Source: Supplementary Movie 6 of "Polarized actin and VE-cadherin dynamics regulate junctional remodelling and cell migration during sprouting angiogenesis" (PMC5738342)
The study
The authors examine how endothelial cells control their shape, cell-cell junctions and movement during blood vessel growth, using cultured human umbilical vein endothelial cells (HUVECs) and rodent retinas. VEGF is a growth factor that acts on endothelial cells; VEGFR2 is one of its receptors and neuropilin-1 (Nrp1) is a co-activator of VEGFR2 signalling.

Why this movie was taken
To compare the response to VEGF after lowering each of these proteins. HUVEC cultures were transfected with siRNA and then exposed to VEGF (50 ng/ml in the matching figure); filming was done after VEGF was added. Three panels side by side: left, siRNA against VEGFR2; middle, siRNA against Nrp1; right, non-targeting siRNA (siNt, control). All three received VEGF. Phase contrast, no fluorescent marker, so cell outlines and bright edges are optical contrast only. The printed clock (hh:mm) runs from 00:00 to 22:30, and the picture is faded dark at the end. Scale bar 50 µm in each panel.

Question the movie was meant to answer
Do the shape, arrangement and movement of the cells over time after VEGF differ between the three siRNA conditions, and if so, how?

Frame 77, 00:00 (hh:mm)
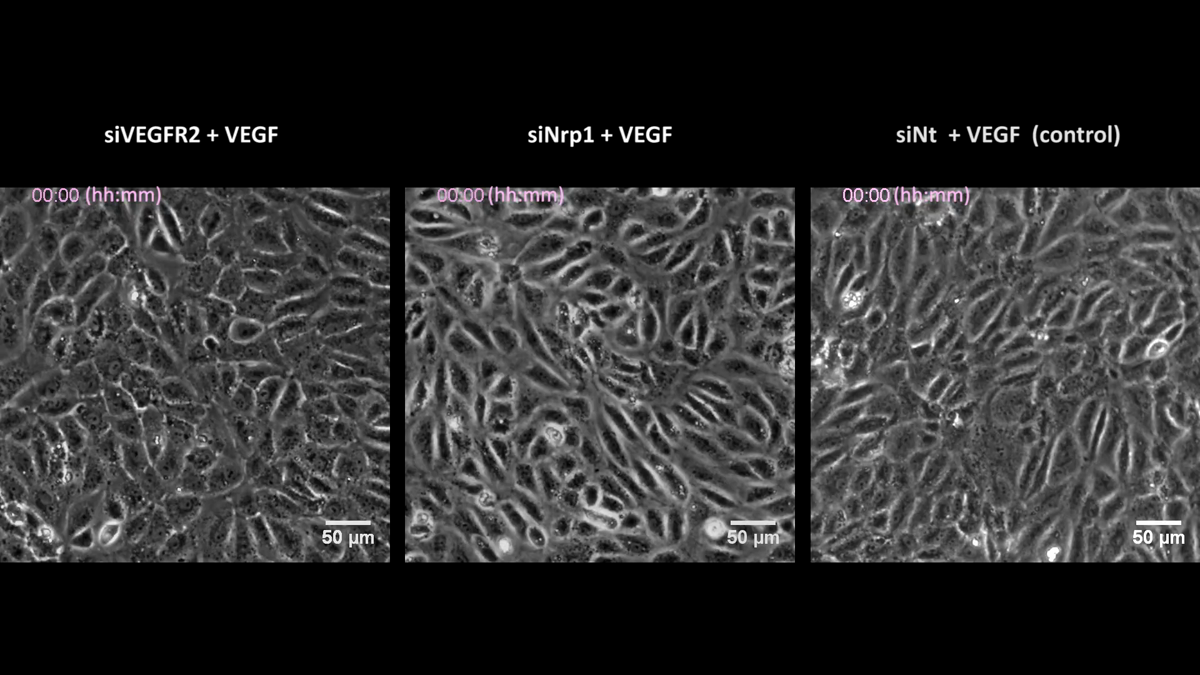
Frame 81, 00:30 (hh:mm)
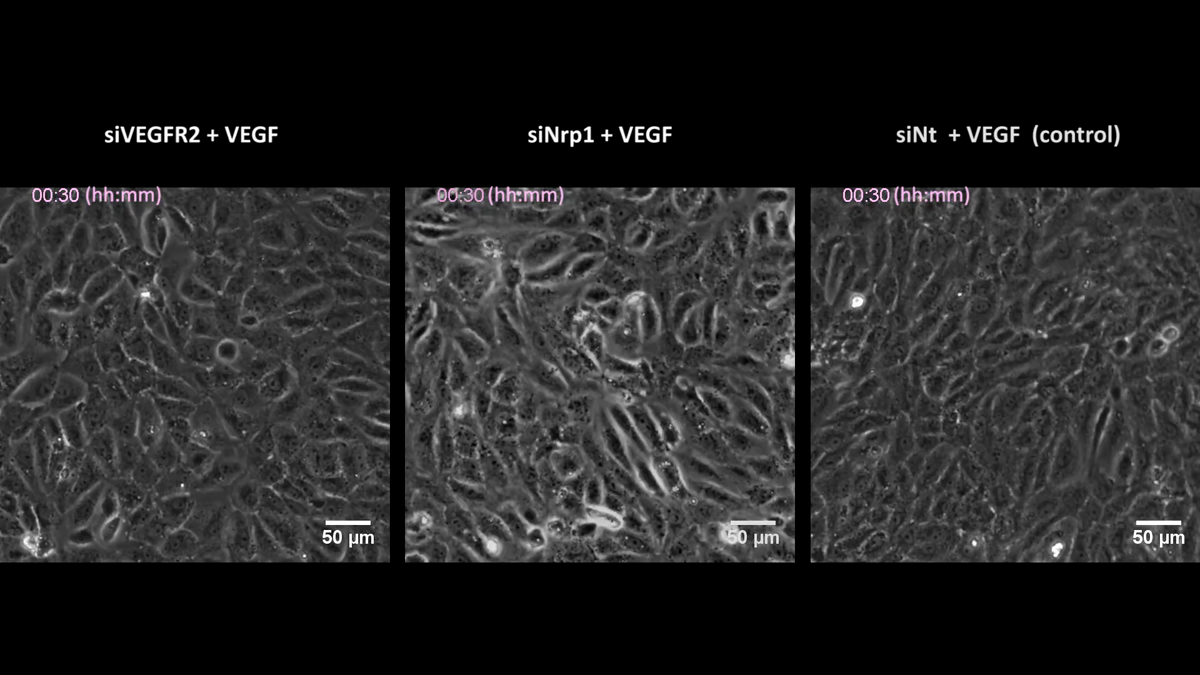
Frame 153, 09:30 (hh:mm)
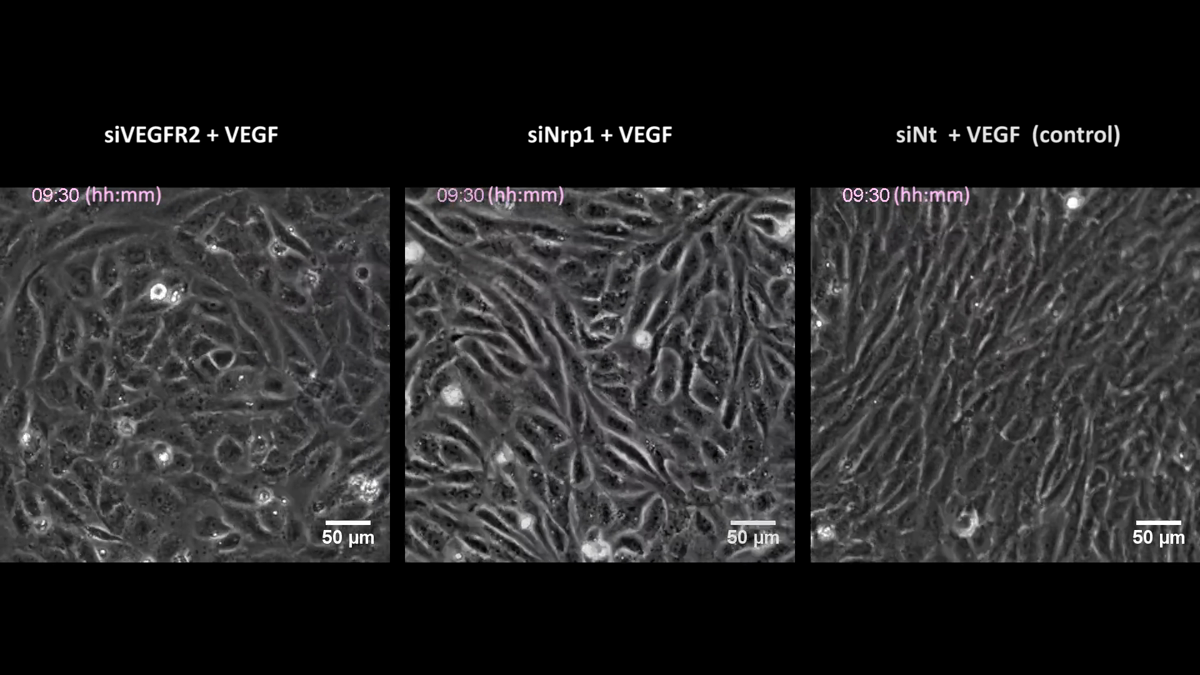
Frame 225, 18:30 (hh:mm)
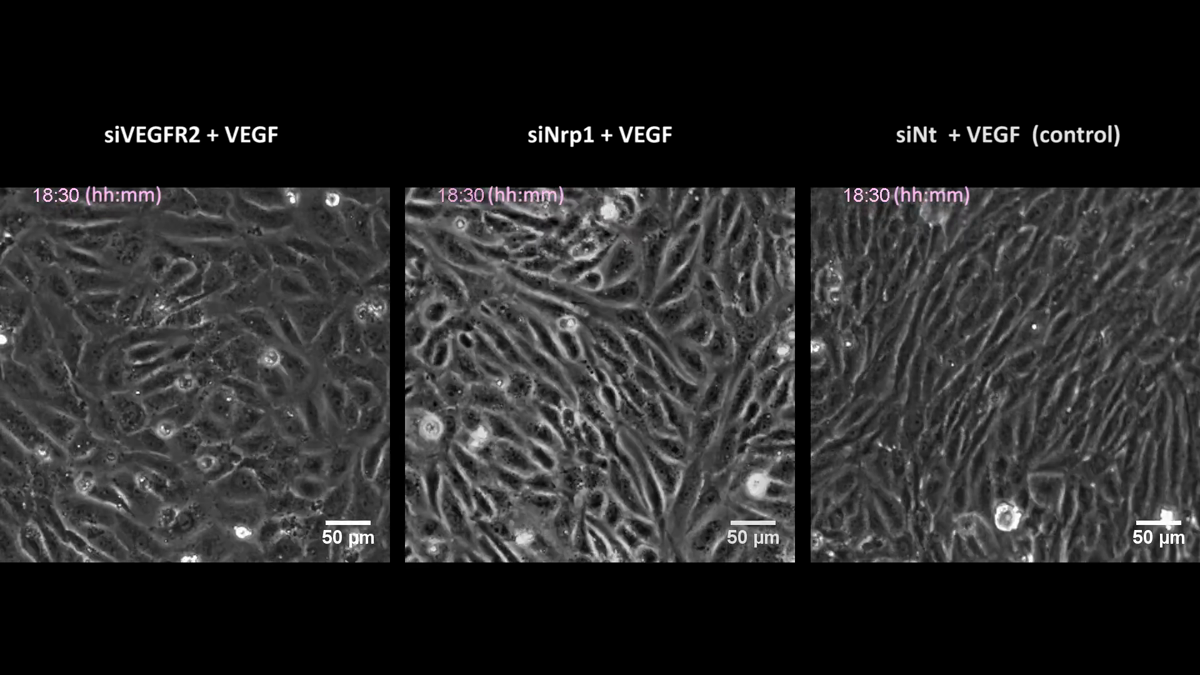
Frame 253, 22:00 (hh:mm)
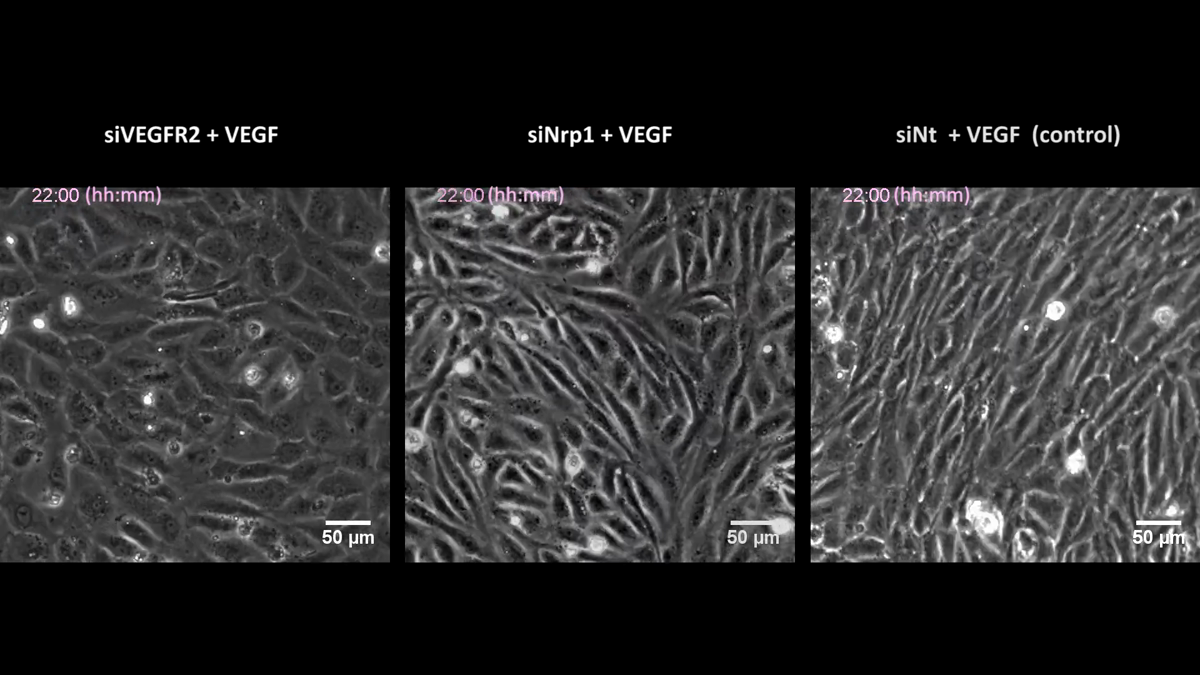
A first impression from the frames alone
Cells with VEGFR2 lowered shift most but elongate least. Seen: VEGFR2-depleted cells stay mostly broad or polygonal while exchanging neighbours. The image-based displacement estimates in the notes rank VEGFR2-depleted (about 10 µm per hour) above Nrp1-depleted (7–8) and control (5–6), the reverse of the elongation ranking. Established: VEGF–VEGFR2 signalling generally promotes endothelial motility, so greater movement without it is unexpected. Inference: shape change and neighbour exchange may be separable outputs. VEGFR2 may lengthen cells and lock them into a coordinated, slowly sliding sheet, while its loss leaves a more fluid, uncoordinated one. Space freed by dying cells, lower density or weaker junctions could also explain it.

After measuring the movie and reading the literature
VEGFR2-depleted cells move most in one field
In the single filmed field per condition, blood vessel cells with VEGFR2 lowered stayed broad yet shifted about 1.5–1.8 times as far as control cells in 22 of 22 hourly bins, but the gap was there from the first hours and may reflect a sparser, less healthy culture rather than the receptor.

Two tests that would settle the cause cannot be run here: density was not countable, and there is no second field or VEGF-free knockdown. One positive control also went partly against the method. What follows is a description of one field per condition.

In that field the cells that lengthen least shift most. With VEGFR2 lowered they remain broad; with Nrp1 lowered they lengthen partly; control cells become long and parallel (edge coherence at the end 0.35, 0.51, 0.57). Displacement runs the other way: medians 11.6, 9.1 and 6.4 µm/h. VEGFR2-depleted exceeds control in 22 of 22 hourly bins and Nrp1-depleted in 21 of 22. Two-hour chains, small dark spots and all quadrants keep the order; unrelated frames give about 33 µm/h. Nearby patches separate more in 2 h (17.1, 12.7, 10.2 µm). Matching is poorer in the VEGFR2-depleted field and some tracks slip, so the size of the gap is approximate.

The proposed mechanism fares less well. The gap does not grow as control cells lengthen: 14.2 against 6.8 µm/h in the first six hourly bins, 14.8 against 7.3 in the last six. Within the control, aligned and unaligned regions move alike. The VEGFR2-depleted sheet has no shorter velocity correlation and similarly straight paths.

Culture state is the likelier cause. Texture scale, a weak proxy for cell size, follows the speed order, and bright rounded cells are twice as common with VEGFR2 lowered. Movement is not raised beside them there, although it is in the Nrp1 field.

Movie 7 supports the method: it recovers the published slowing by VE-cadherin overexpression (Fig. 4n). Movie 5 does not: its VEGF field is measured as slowing even at 10-min steps, whereas the paper's hand tracking reports speeding up (Fig. 4c). If long sliding cells are underestimated, the present gap is exaggerated. Movie 5 also shows VEGF above PBS, opposite to what a motility gain from VEGFR2 loss would suggest.

The paper gives elongation, blots and perimeter for these knockdowns, no speed, and calls polygonal cells slow. The ranking was not found in print. A receptor-specific cause is possible, about one in five, and untested.

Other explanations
A. VEGFR2 loss truly raises rearrangement (about 20%). For: graded order in four estimators. Against: 1 field each, gap present from the start, texture follows the same order, Movie 5 gives VEGF > PBS, no VEGF-free knockdown.
B. Measurement bias as main cause (about 20%). For: the positive control partly failed. Movie 5's VEGF field is measured as slowing (mean 16.2 to 11.3 µm/h; 13.6 to 10.3 with 10-min chaining), whereas the paper's hand tracking rises from about 0.20 to 0.31 µm/min (Fig. 4c). Long sliding cells may be underestimated, or that field is atypical. Worse matching in siVEGFR2 adds to this. Against: Movie 7's published order is recovered (Fig. 4n); motion along edges is detected more than across (siNt 6.9 vs 2.6); spots agree; within Movie 5 late, aligned regions are faster than unaligned (10.8 vs 8.1).
C. Elongation locks cells into a coordinated sheet. Not supported: within siNt speed is flat with local alignment (9.5, 9.6, 9.2); velocity correlation at 45 µm is 0.21 siVEGFR2 vs 0.11 siNt; straightness 0.74–0.80 vs 0.78–0.83. Sliding of neighbours in opposite directions could lower the siNt correlation.
D. Stage drift. Order unchanged after median removal.

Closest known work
PMC5738342 (source, opened): same movie; elongation blocked by siVEGFR2, no speed reported; velocity data from other cultures point the opposite way. Left as new: the displacement ranking in this one field.
PMC5030275 (opened, passages only): endothelial cells expressing single VEGF isoforms, with VEGFR2 instability in VEGF120-only cells; no VEGFR2 knockdown in a confluent HUVEC sheet in what I read.
PMC5719432, PMC5503580, PMC3236226 (titles/openings only): VEGFR2 signalling promotes endothelial migration in other assays; opposite direction.
PMC9818602 (opening only): density-dependent jamming in astrocytes and glioblastoma; a model for the ordinary explanation.
Nine searches of open titles and abstracts found no report of greater displacement after VEGFR2 loss in confluent endothelium; this is a limited search.

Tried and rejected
Stage drift; random matching; poor match quality (order holds at NCC above 0.7); edge-only signal (spots agree); local space beside dying cells in siVEGFR2 (no excess), though siNrp1 does show one; local slowing by alignment in siNt (none); shorter velocity correlation in siVEGFR2 (it is not shorter). Nuclei could not be counted reliably, so density is not tested.

